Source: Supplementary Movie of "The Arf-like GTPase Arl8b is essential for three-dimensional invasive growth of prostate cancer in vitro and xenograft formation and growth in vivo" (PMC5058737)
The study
The authors deplete Arl8b, a small GTPase that sits on lysosomes and recruits kinesin motors to them, in human prostate cancer cell lines. They test what this does to lysosome position, cell behaviour, invasion, metabolism and tumour growth.

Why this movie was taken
To compare the behaviour of control and Arl8b-depleted cells in culture. Four panels: DU145 top, PPC1 bottom; left NT (non-target control shRNA), right KD (Arl8b shRNA), both stable lentiviral lines. The images are greyscale transmitted light with no fluorescent marker. The microscope, medium and surface are not stated for this movie. The printed clock runs from day 0, 0:15 to day 1, 12:30, about 15 min per frame if evenly spaced. Each panel has a scale bar, but its value is hard to read.

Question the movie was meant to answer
Do control and Arl8b-knockdown cells of each line differ in how they attach and spread over time?

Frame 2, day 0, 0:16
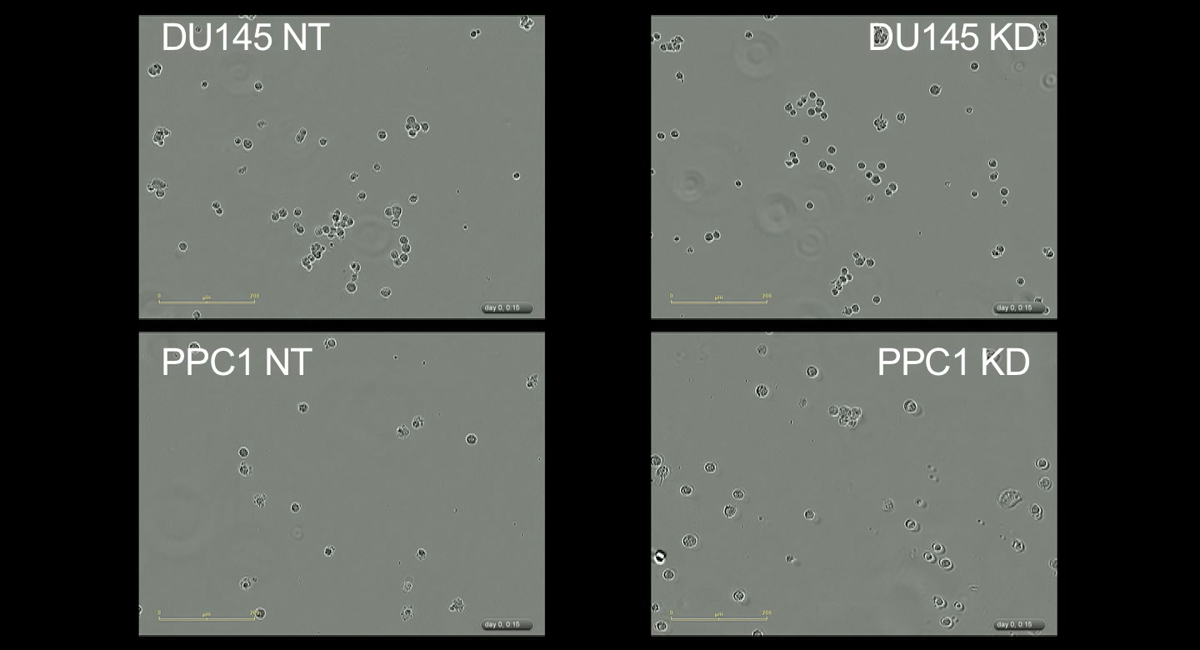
These are two human prostate cancer lines, DU145 and PPC1, freshly seeded and just starting to settle. A rounded cell is held in shape by its contractile actin cortex. To spread, integrins must bind matrix proteins on the surface, after which actin polymerisation pushes out lamellipodia and adhesions and microtubules stabilise the flattened shape. In other cells, Arl8b on lysosomes recruits kinesin-1 through SKIP, carrying lysosomes along microtubules toward the periphery. There they can release proteases, deliver membrane and influence adhesion turnover and growth signalling. The knockdown asks whether losing that outward transport alters attachment and spreading; lysosomes themselves are unlabelled here.

At about 15 minutes, nearly all cells in all four populations are still compact and refractile, roughly 20 µm across if the bar reads 200 µm. DU145 cells of both genotypes lie singly or in small clumps, probably incomplete dissociation or chance contact during settling. Some PPC1 control cells have ragged, knobbly outlines, possibly blebs or early protrusions. PPC1 knockdown cells look somewhat larger, though focus may contribute, and one is already broader and flatter. PPC1 controls are also sparser than their knockdown counterparts, so differing neighbour contact could confound later comparison. No genotype effect on spreading can be judged yet.

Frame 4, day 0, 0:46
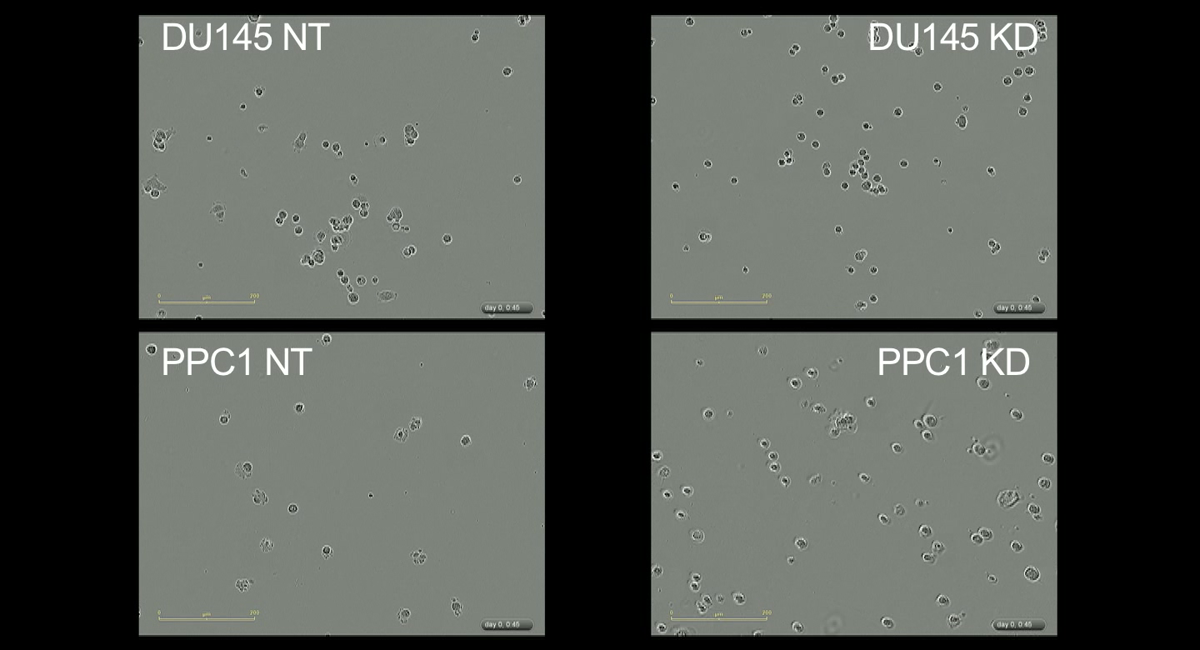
A few control cells are moving from settling to anchored spreading, while most cells remain round. In DU145 controls, several cells stay in place and flatten into broader, lower-contrast shapes, including one at the left edge with a thin skirt and another stretched out near the bottom. This fits integrin engagement followed by Rac/Arp2/3-driven actin protrusion. DU145 knockdown cells are nearly all still round, and many change position or leave their groups between time points. They are probably weakly attached and carried by fluid, since unspread cells cannot crawl that fast.

Several PPC1 controls keep their places and have more lobed, ragged margins, either early protrusions or persistent blebs. PPC1 knockdown cells mostly stay compact, and more have appeared, so settling continues; the early flat cell and the clump hold position. Knockdown cells now look smaller, so focus probably explains much of their earlier apparent size. A spreading delay after Arl8b loss is possible, but unequal settling could also produce this difference.

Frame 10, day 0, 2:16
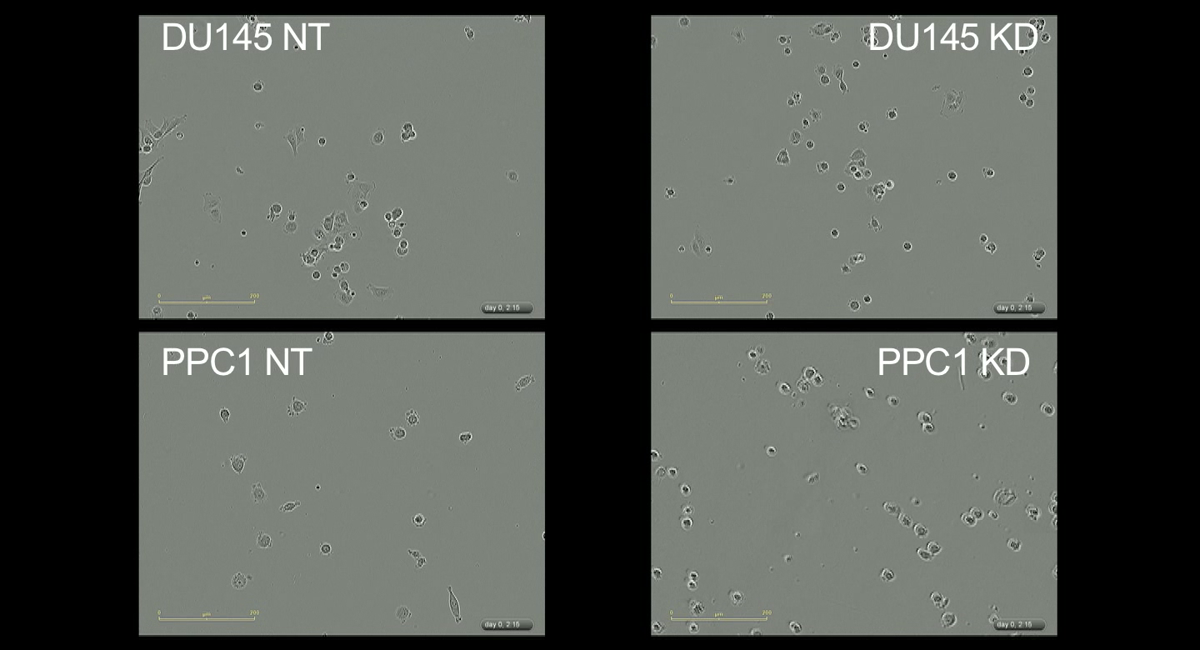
Spreading is now under way in DU145 of both genotypes, and knockdown cells lag rather than fail. Many controls have become thin and angular, and those at the left edge pull out into long, pointed shapes, so they are polarising as well as flattening. This probably means actin protrusion at a few sites, with adhesions and microtubules stabilising the chosen axis. Several DU145 knockdown cells now show broad skirts or triangular outlines, mostly from the second half of this interval, so depleted cells can still build lamellae.

In PPC1 controls, one cell near the bottom draws out into a spindle from about 1:15, and others gain fringed or tapered margins while staying put. Most PPC1 knockdown cells stay round and refractile. They shift early, then largely hold position from about 1:15, suggesting attachment without spreading, although calmer medium would look similar. Arl8b loss may slow the step after first contact, possibly through lysosome-dependent adhesion or membrane supply, but crowding and uneven settling remain alternatives.

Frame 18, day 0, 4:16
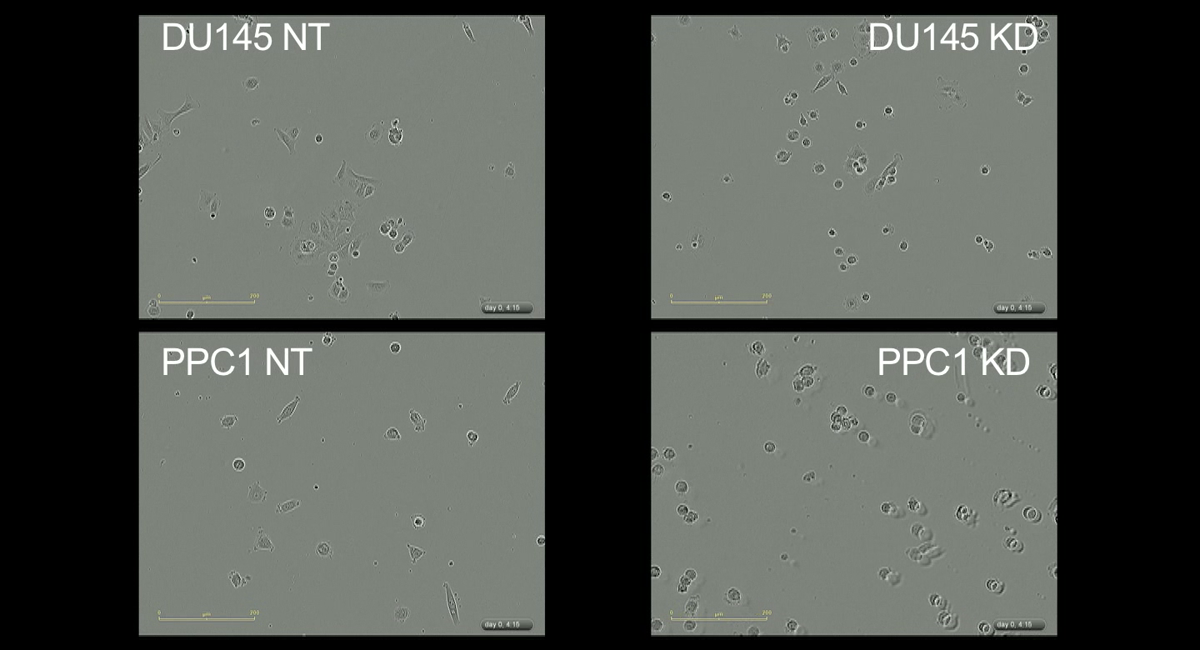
Control cells are consolidating their spread shapes, while Arl8b-depleted cells remain divided between a few that spread and many that stay round. In the main DU145 control group, neighbours flatten into a thin, overlapping patch and others draw out beside it, so adhesions now probably hold the lamellae open against cortical tension. In DU145 knockdown, two neighbouring cells near the top become spindles and one beside a clump elongates. The triangular cell left of that clump, however, becomes compact again, suggesting that some early protrusions are not stabilised.

Among PPC1 controls, another cell becomes a spindle and others turn angular. One tapered cell rounds up abruptly around 3:30, from either mitotic entry or retraction; no division is visible yet. Most PPC1 knockdown cells hold position yet stay round, strengthening the case for attachment without spreading. A small group toward the right is an exception: by 3:15 its members begin to lengthen and flatten together, so depletion does not prevent spreading in this line. Other changes in size and doubled edges largely reflect focus. Impaired adhesion maturation is one possible cause of the lag, but reduced viability or uneven seeding is not excluded.

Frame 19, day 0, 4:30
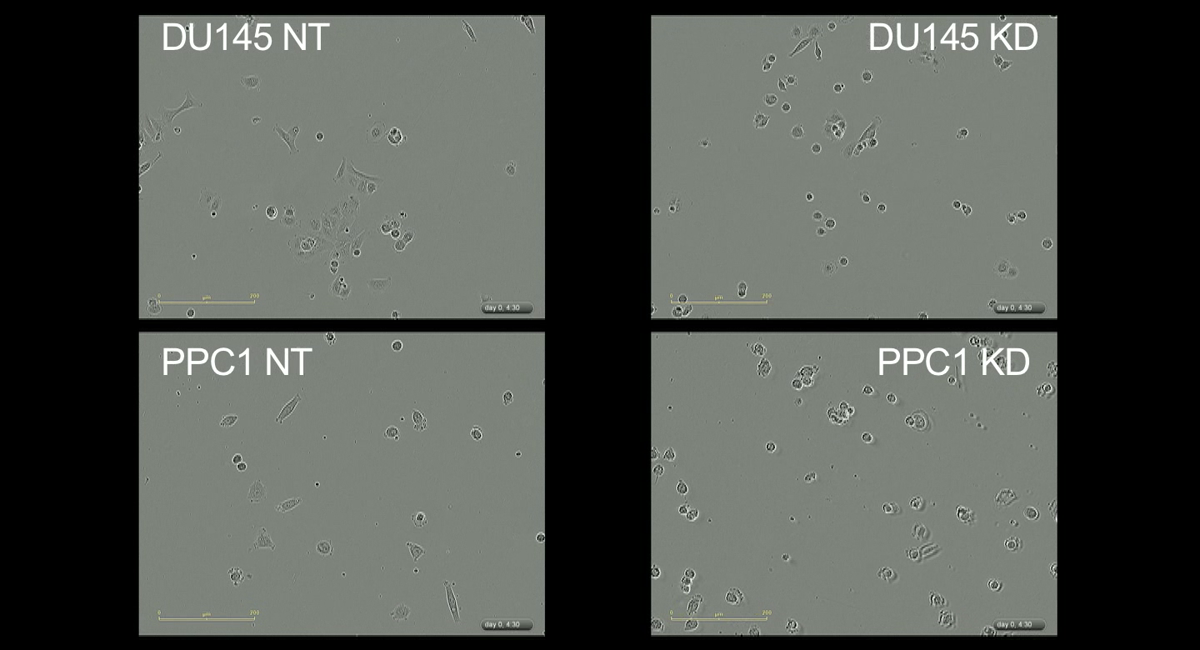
A PPC1 control cell completes division: the smooth round cell left of centre is replaced in place by two smaller, touching round cells. It is the one that rounded around 3:30 and has stayed spherical since, so that rounding was mitotic entry, not retraction. Mitotic cells stiffen their cortex and dismantle most adhesions, so these daughters should need to spread again. Another PPC1 control, a spindle near the right edge, shortens into a compact body, through retraction or mitotic rounding, while a rounder neighbour tapers. Roundness therefore does not always mean failure to spread.

PPC1 knockdown cells remain mostly compact, though several at the left edge show pointed or ragged margins, possibly first protrusions; sharper focus could also reveal existing ones. The DU145 knockdown cells all shift together by about 90 µm with their arrangement intact, so this is field displacement, not migration. That differs from the first 45 minutes, when individual round cells changed their places relative to one another, which does fit weak attachment. Their two spindles persist, and DU145 controls change little.

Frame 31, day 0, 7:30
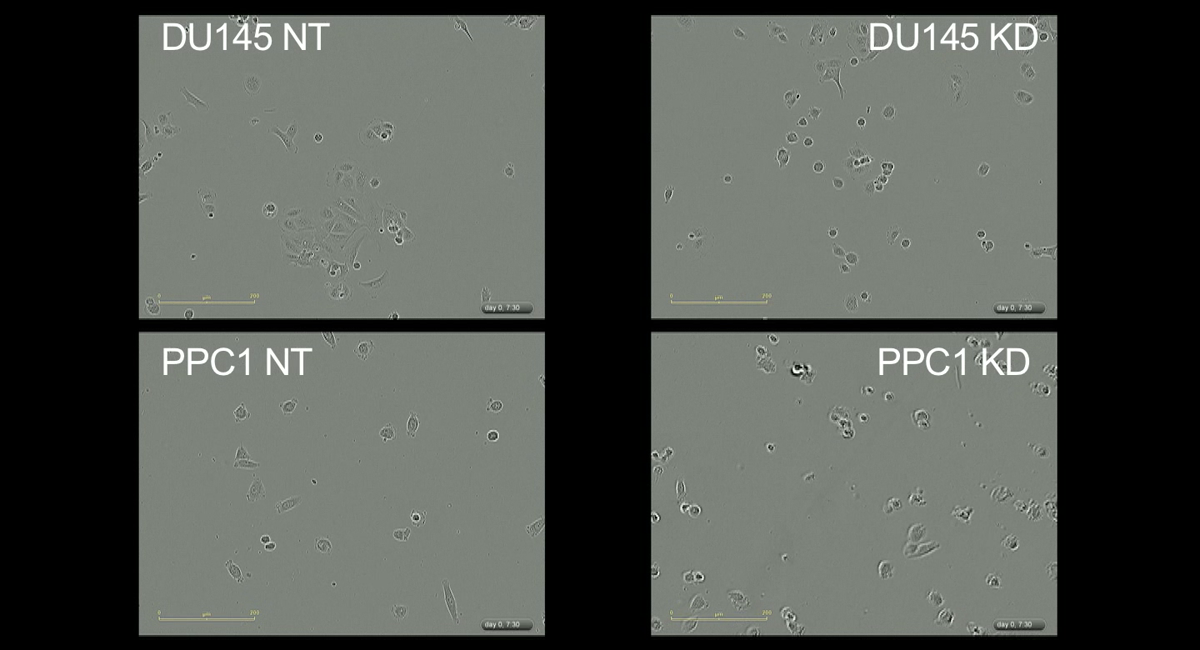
PPC1 controls are cycling between anchored and rounded states, and at least one depleted DU145 cell does the same, although most depleted cells gain shape slowly. The PPC1 daughters seen at 4:30 have spread again into tapered, angular cells by about 7:00. Just below, the triangular cell rounds around 7:00 and a round doublet takes its place by 7:30, fitting another division. The upper spindle is round by about 5:00 and looks doubled near 7:00, so it probably divides too.

In PPC1 knockdown, a cell near the left edge becomes a spindle by about 6:00 and the group toward the right broadens further, but most others stay compact, even allowing for the poorer late focus. More DU145 knockdown cells are oval or angular. The elongated one beside the clump stretches further by 6:00, loses its extension within 15 minutes, is a smooth sphere by 6:45 and a doublet by 7:00. This sequence fits mitotic rounding and division rather than failed grip, so depletion does not evidently block mitosis. All four fields are blank for one frame at 5:30 and return unchanged, so focus was lost, not cells. DU145 controls keep broadening their thin patch.

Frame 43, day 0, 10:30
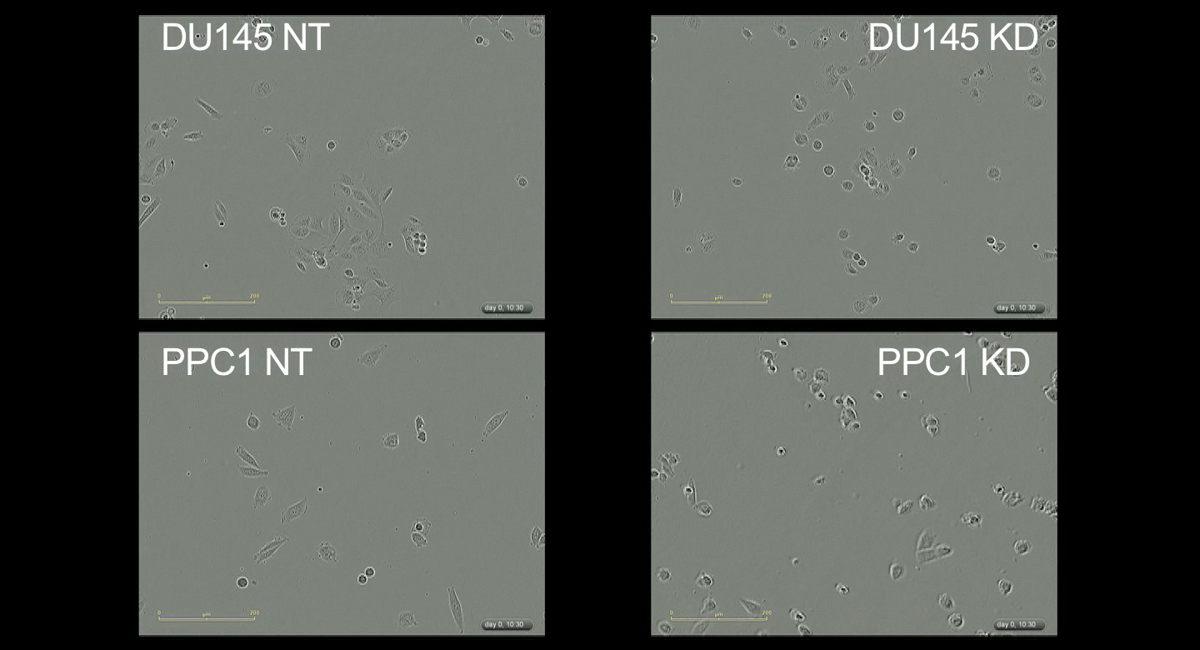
PPC1 controls now combine stable spreading with repeated division, and depleted DU145 cells also divide and respread, while most depleted PPC1 cells remain compact. The PPC1 control daughters formed near 7:30 are elongated again by 8:30. An upper tapered control rounds by about 9:30–10:00 and is a doublet by 10:30, fitting division, and a lower angular cell rounds without dividing yet. Another round control probably loosens from the upper right and drifts as a round pair, as cells can when mitosis removes most adhesions.

In DU145 knockdown, the daughters formed near 7:00 flatten beside the clump by 8:00–8:45. In a lower group, another cell becomes a smooth sphere by 9:45 and two touching cells by 10:15. Once attached, then, depleted cells can restore grip within one to two hours. Others elongate, but many stay round, so the lag in first spreading persists. DU145 controls add more spindles and broad cells.

In PPC1 knockdown, the broad pair toward the right flattens further and a few lower cells become angular. Near the top, the clump present since the start opens into a row by 8:00, takes up a loose neighbour and compacts again; its members probably hold each other better than the surface.

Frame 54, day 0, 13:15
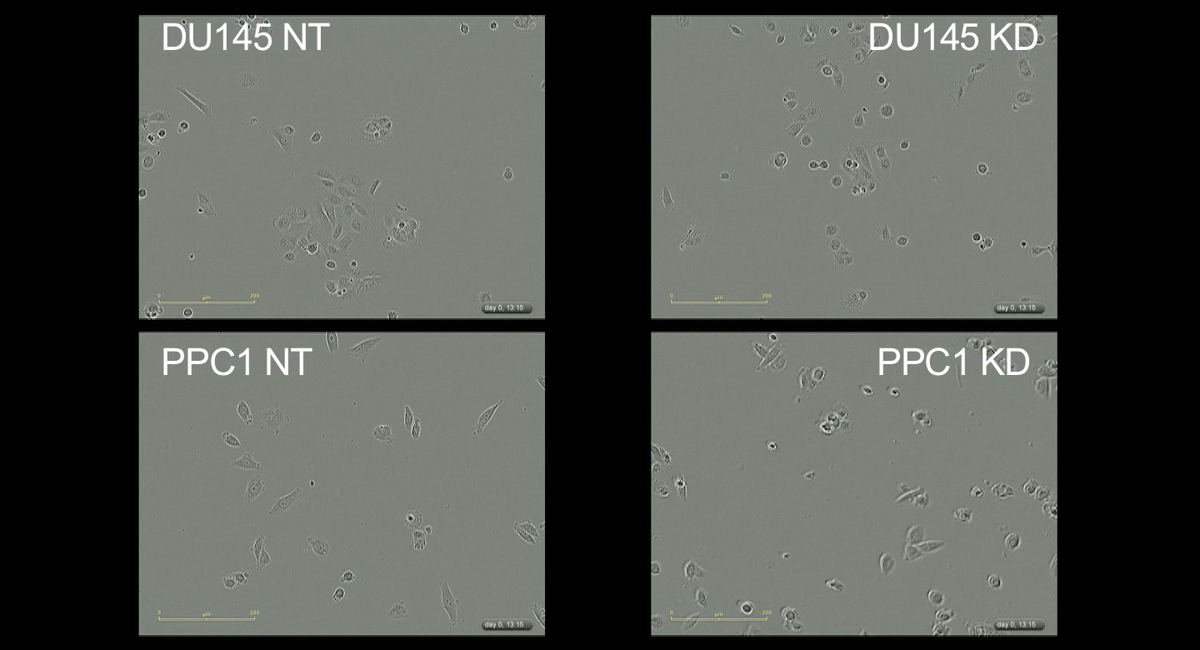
Arl8b-depleted cells are still gaining spread shape late, so the defect looks more like delay than permanent failure. In DU145 knockdown, the two daughters formed near 10:15 in the lower group begin to flatten by about 11:00 and join their neighbours in a thin sheet by 12:00, while the pair below becomes flatter and fringed. Others elongate within the central clump. A round knockdown cell left of that clump is replaced by a joined doublet at 13:15, probably another division.

In PPC1 knockdown, cells near the upper left become crossed spindles by 13:15, and some toward the right elongate. A tapered cell at the lower left shortens by 12:15 and is a smooth sphere from 12:45, probably entering mitosis. The upper cluster changes shape repeatedly yet ends compact, consistent with cell-cell adhesion and contractility outweighing grip on the substrate. Most others stay round, even allowing for changing focus.

PPC1 control daughters from about 10:30 have respread into tapered cells, while the earlier elongated sisters move apart. The lower-left round control becomes a doublet, probably completing mitosis. In DU145 controls, the bright clump beside the main patch also flattens.

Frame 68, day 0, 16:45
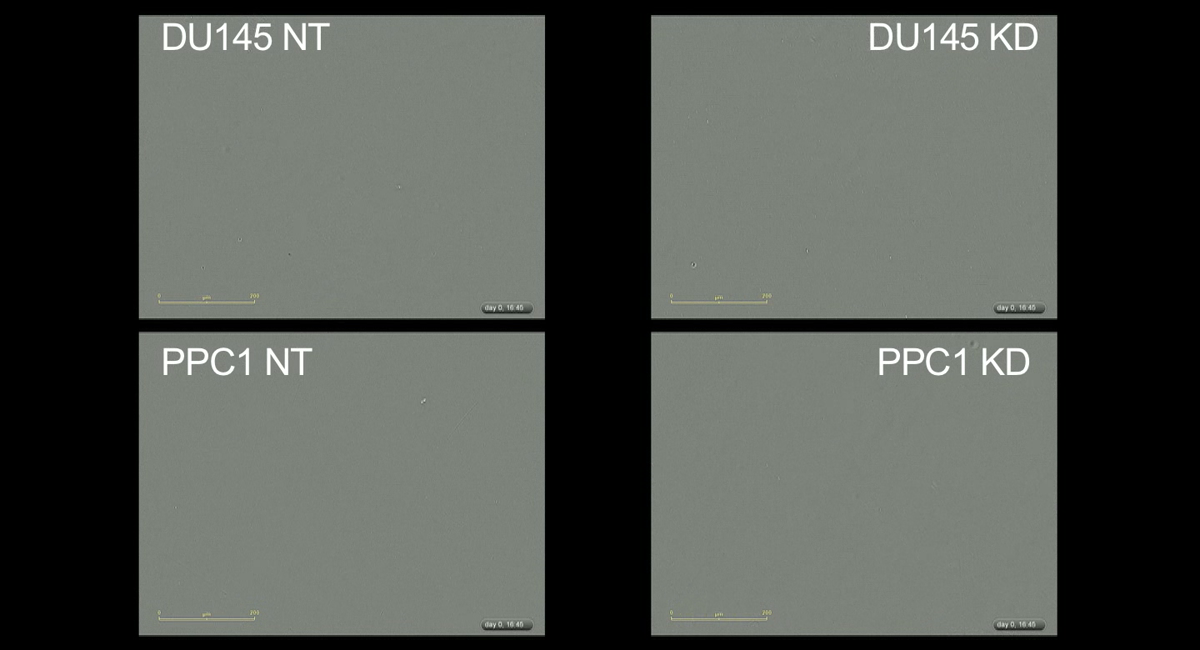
Depleted cells of both lines divide and regain grip before the fields go blank at 16:45. The lower-left PPC1 knockdown sphere is a doublet by 13:30, and its daughters flatten by about 14:15. Two round DU145 knockdown cells beside the central clump become doublets by about 15:00 and flatten by 16:30. Respreading after mitosis is therefore quick even without normal Arl8b, whereas first spreading was slow.

The PPC1 knockdown cluster near the top opens by 14:45. By 15:30 one member is a broad, lens-shaped cell beside neighbours that stay round, and a flattened cell lies below it, so substrate grip is overcoming mutual adhesion and contractility in some members. The crossed spindles at upper left separate into broad, oval cells, while the spread group toward the right persists.

The lower-left PPC1 control doublet gives way to tapered cells by about 14:45. The upper-right control daughters, by contrast, shorten into knobbly bodies by then and stay so, which shows that unstable shape is not confined to depletion. DU145 controls keep their thin patch.

At 16:45 cells in all four populations vanish within 15 minutes of being clearly spread, as they did for one frame at 5:30, so focus was lost; this is not detachment or death.

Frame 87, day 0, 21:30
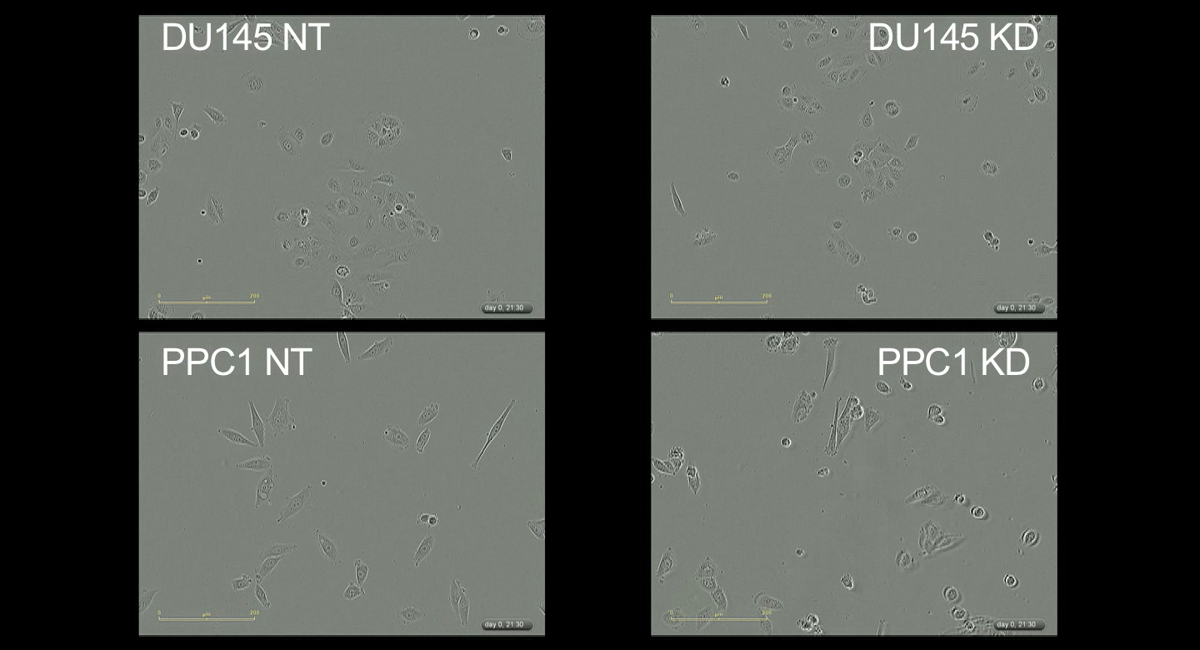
Some Arl8b-depleted PPC1 cells now polarise and disperse, while others stay round. The return of all four populations by 17:00 confirms that the blank fields were an imaging failure.

In the upper PPC1 knockdown cluster, two joined cells part by about 19:00. One moves away behind a broad, fan-shaped front with a thinning tail; the other extends in the opposite direction from a widened foot. This fits Rac/Arp2/3-driven protrusion coupled to myosin contraction and trailing adhesion. A round neighbour becomes triangular by 20:45, but those beside the lens-shaped cell stay round. The machinery for polarity therefore survives depletion, with late, uneven deployment; incomplete knockdown in some cells could contribute.

The PPC1 controls at upper right respread into tapered cells. A long spindle near the lower edge is a sphere by 17:00, a doublet by 17:45 and an elongated pair by 18:45, and a round cell above it becomes a doublet by 21:15, both fitting division. In DU145 knockdown, the central clump flattens into a patch resembling the controls', while a flat cell below rounds by 19:45 and from 21:00 contorts into a beaded body, probably through blebbing during cytokinesis.

